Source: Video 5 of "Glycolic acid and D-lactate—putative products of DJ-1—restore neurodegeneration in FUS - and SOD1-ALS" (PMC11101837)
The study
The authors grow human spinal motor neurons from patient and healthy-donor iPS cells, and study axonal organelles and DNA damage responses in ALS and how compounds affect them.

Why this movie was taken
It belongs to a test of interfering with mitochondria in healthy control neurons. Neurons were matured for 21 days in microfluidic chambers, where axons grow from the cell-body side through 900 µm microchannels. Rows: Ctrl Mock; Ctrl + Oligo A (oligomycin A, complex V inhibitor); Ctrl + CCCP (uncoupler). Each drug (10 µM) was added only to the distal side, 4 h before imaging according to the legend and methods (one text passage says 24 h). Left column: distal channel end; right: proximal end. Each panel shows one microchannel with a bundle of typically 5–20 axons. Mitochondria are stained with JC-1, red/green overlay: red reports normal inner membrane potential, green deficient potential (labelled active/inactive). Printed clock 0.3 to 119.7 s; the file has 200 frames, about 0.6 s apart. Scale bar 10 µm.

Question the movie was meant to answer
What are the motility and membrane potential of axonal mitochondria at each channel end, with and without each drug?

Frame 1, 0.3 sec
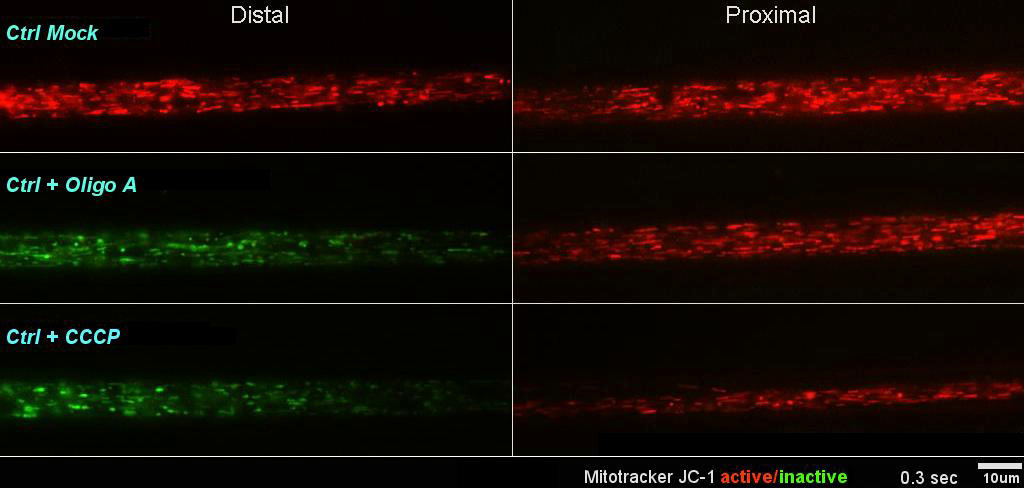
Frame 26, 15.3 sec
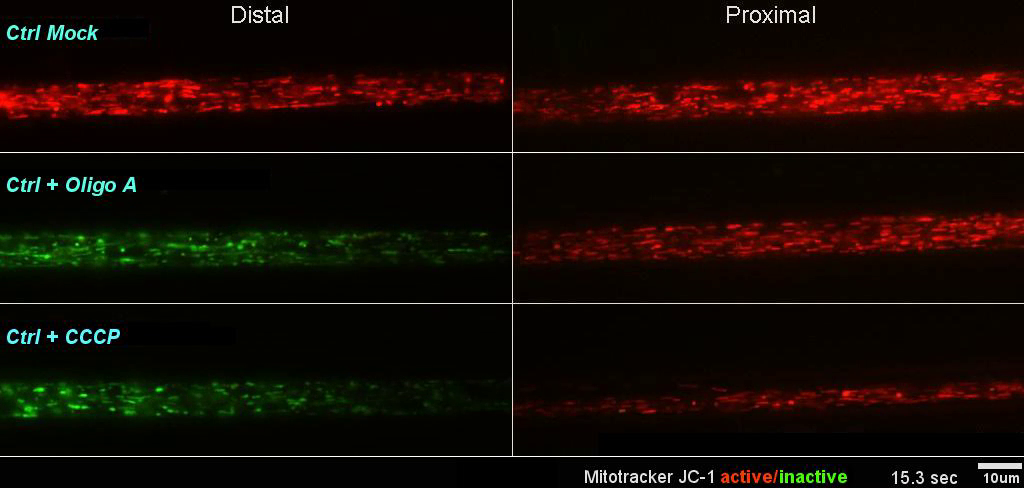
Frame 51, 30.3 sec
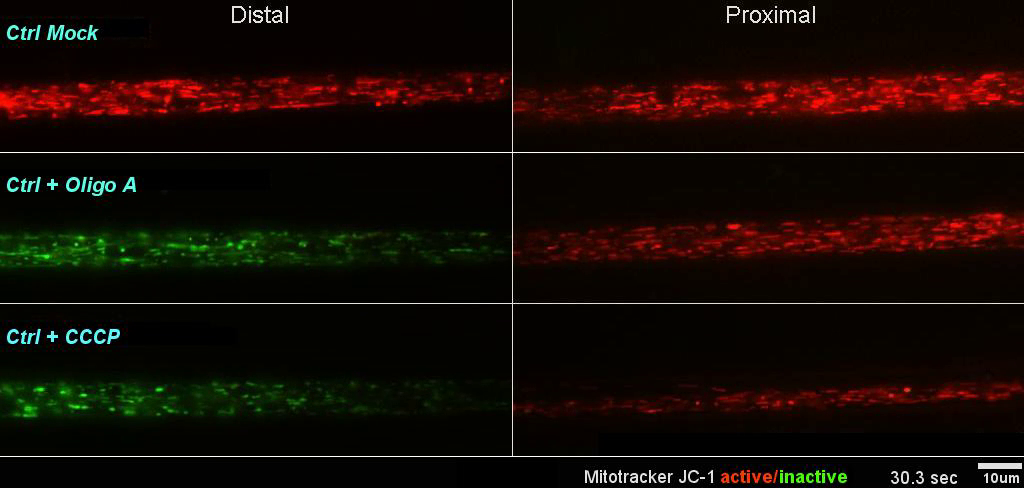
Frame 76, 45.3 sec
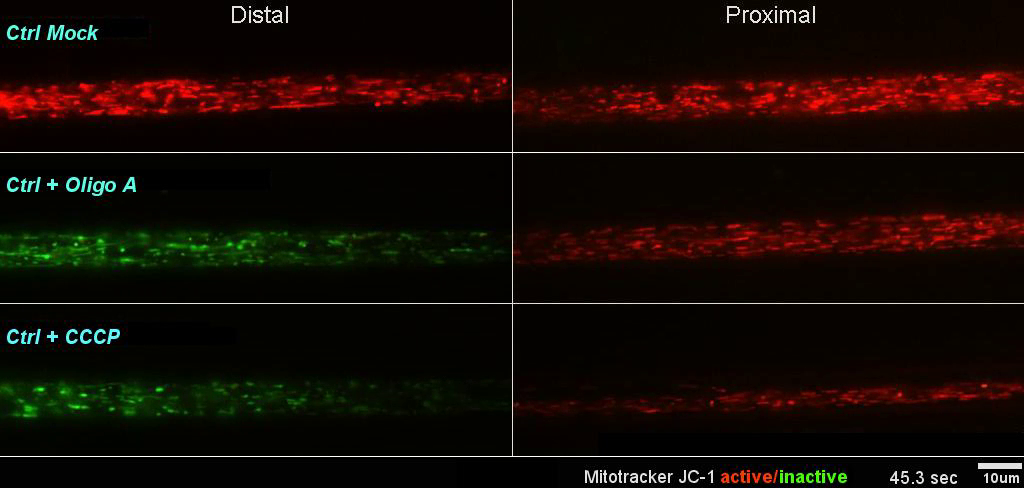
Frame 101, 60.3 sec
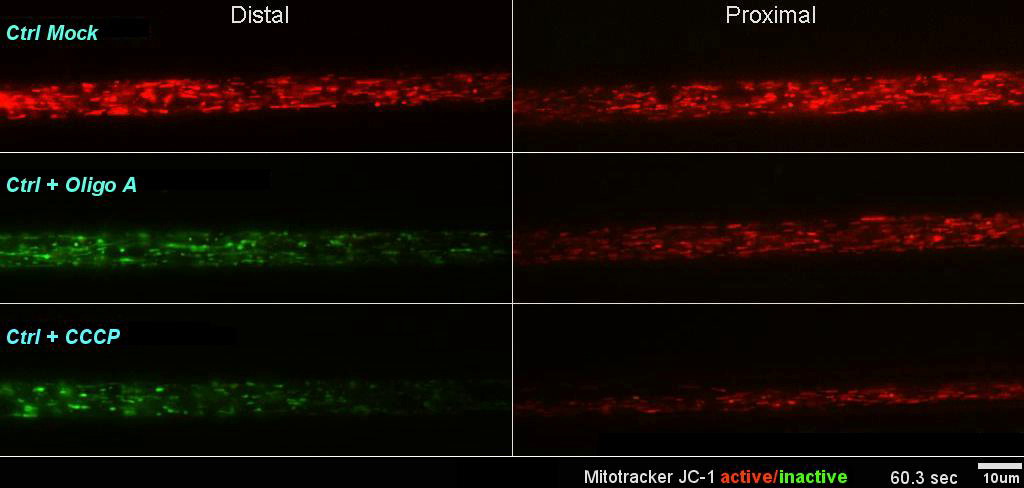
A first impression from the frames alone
A complex V blocker leaves distal mitochondria as depolarized by JC-1 as the uncoupler does. Distal oligomycin mitochondria show almost only low-potential JC-1 signal for the whole recording, much like those treated with CCCP. Acute complex V block normally preserves or raises potential because it closes the route by which protons return. One explanation is that complex V was running in reverse in these distal axons, with glycolytic ATP holding the gradient because the respiratory chain was too weak to do so. Hours of ATP loss, pore opening, respiratory failure or off-target action at 10 µM could give the same picture. Reverse operation would mean that distal axons of healthy motor neurons already lean on glycolysis. The signal is seen; the mechanism is inference.

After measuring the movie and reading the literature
Blocking ATP synthase depolarizes axon mitochondria, as reported
In one microchannel of healthy human motor axons, all mitochondria counted at the end treated with an ATP synthase blocker had lost the high-voltage dye colour, much as with an uncoupler; the authors already report this, and the movie cannot show why it happens.

What cannot be tested comes first. This recording starts 4 h after a high dose of drug, with one microchannel per condition and no other potential dye. It can show the state of the mitochondria, not how they got there.

Acute complex V block usually holds or raises mitochondrial potential, because it closes the main route by which protons return (established knowledge). The reader noticed that distal axons under oligomycin A look as depolarized as those under the uncoupler CCCP, and asked whether complex V was already running backwards.

The observation is real. Green-dominant objects number 57 of 57 under distal oligomycin and 41 of 41 under CCCP in the first frame, against 0 of 55 in distal mock. The last frame gives 49 of 49, 45 of 45 and 0 of 50, and no proximal object is green-dominant. Mitochondria at the treated ends hardly move. Drift, repeated frames and clipping do not explain it. Equality with CCCP is only approximate: oligomycin medians are slightly higher (0.30-0.31 against 0.24-0.26), and compression bleed makes such a difference unreadable. Proximal ratios are also lower under both drugs than in mock, so the far end may not be wholly untouched. None of four other movies opened repeats oligomycin with JC-1, though two show that the dye overlay can display red, green and intermediate states.

The authors already say this. Figure 3A and its legend report loss of inner membrane potential at the distal site with both drugs, and the Discussion calls it depolarization. They plot no ratio for these treatments, and the passages read do not discuss why complex V block should depolarize.

The ordinary account is delayed collapse: in hippocampal neurons, oligomycin A first raises TMRM and then collapses it within 30 minutes (PMC7568535). Standing reversal has a precedent in embryonic hippocampal neurons (PMC3541538) and was inferred in MAPT patient neurons but not in their controls (PMC5357682). The embryonic neurons had a low resting JC-1 ratio; the authors' controls show no such distal deficit (Fig 1E). The mock panels here cannot add to that, because their green signal sits near the bleed level.

I put delayed secondary depolarization at about 60%, standing reversal at 12%, off-target action at 12% and a dye or display effect at 16%, all inferred. The finding belongs to the source paper; what remains open is its cause. TMRM in distal axons during the first minutes of low-dose oligomycin, with and without a glycolysis block, would settle it.

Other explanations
1. Complex V already in reverse in healthy distal axons, potential held by glycolytic ATP: about 12%. For: embryonic rat hippocampal neurons do this and oligomycin lowers their potential (PMC3541538). Against: those neurons had a JC-1 ratio about 30% of postnatal ones, while Fig 1E shows no distal deficit in controls; control iPSC-derived neurons showed no acute response to oligomycin (2.95±3.76%, PMC5357682). Neither of those is a distal motor axon. Reversal beginning only after respiration fails is counted in the best explanation.
2. Off-target or toxic action at 10 µM: about 12%. For: high dose; authors limit exposure to 4 h to avoid toxic side effects; their earlier paper saw axonal swelling (PMC5780468). Against: hippocampal neurons survived up to 10 µM.
3. Dye or display effect (loading, plasma-membrane potential, non-linear aggregation, per-panel contrast): about 16%. For: no raw channels, chroma bleed, JC-1 called ambiguous by others. Against: proximal ends stay red, 0 of 50 objects green-dominant under oligomycin at frame 1; V9 shows graded colours. Proximal ratios are lower under drug than mock (12.7 and 7.5 vs 18.1), and proximal oligomycin red fades 97 to 55, so some drug spread, bleaching or focus change is possible.

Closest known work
Nearest: PMC11101837 (source, opened), the same observation in legend and Discussion. Left as new: only a per-object count on display pixels, and the unanswered mechanism.
PMC7568535 (opened, passages): 1 µM oligomycin A, transient TMRM rise then collapse by 30 min; primary hippocampal soma and dendrites, not human motor axons.
PMC3541538 (opened, passages): oligomycin depolarizes embryonic rat hippocampal neurons through reverse complex V; the candidate's mechanism, shown with TMRM and an ATP sensor in another cell type.
PMC5357682 (opened, passages): iPSC-derived neurons; controls no acute response, MAPT 10+16 patient neurons drop 28.4% and 19.9%, read as reversal; not motor axons.
PMC6233479 (opened, passages): same group, distal 10 µM oligomycin A for 4 h in control axons, motility loss and possible leak to the proximal side; JC-1 under the drug not seen in the passages returned.
PMC5780468 (opened, passages): same group, distal oligomycin A, trafficking arrest, axonal swelling, disrupted network with MitoTracker Deep Red.

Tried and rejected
Residual red as a polarized minority in drug panels: rejected, since 0 objects exceed R/G 1 in any distal drug frame and much red follows chroma bleed. Left-to-right rise in R/G (oligomycin 0.22 to 0.42, CCCP 0.20 to 0.48) as a recovery gradient: rejected, since red stays low (14 to 17; 11 to 12) while green falls. Saturation, drift and repeated frames as causes: rejected. Equal distal and proximal mock ratios in this movie as proof of a healthy distal chain: withdrawn, because green there is near bleed level. Proximal fading under oligomycin (97 to 55) as drug spread: undecided, since proximal CCCP (55 to 39) and mock (119 to 102) fade too.

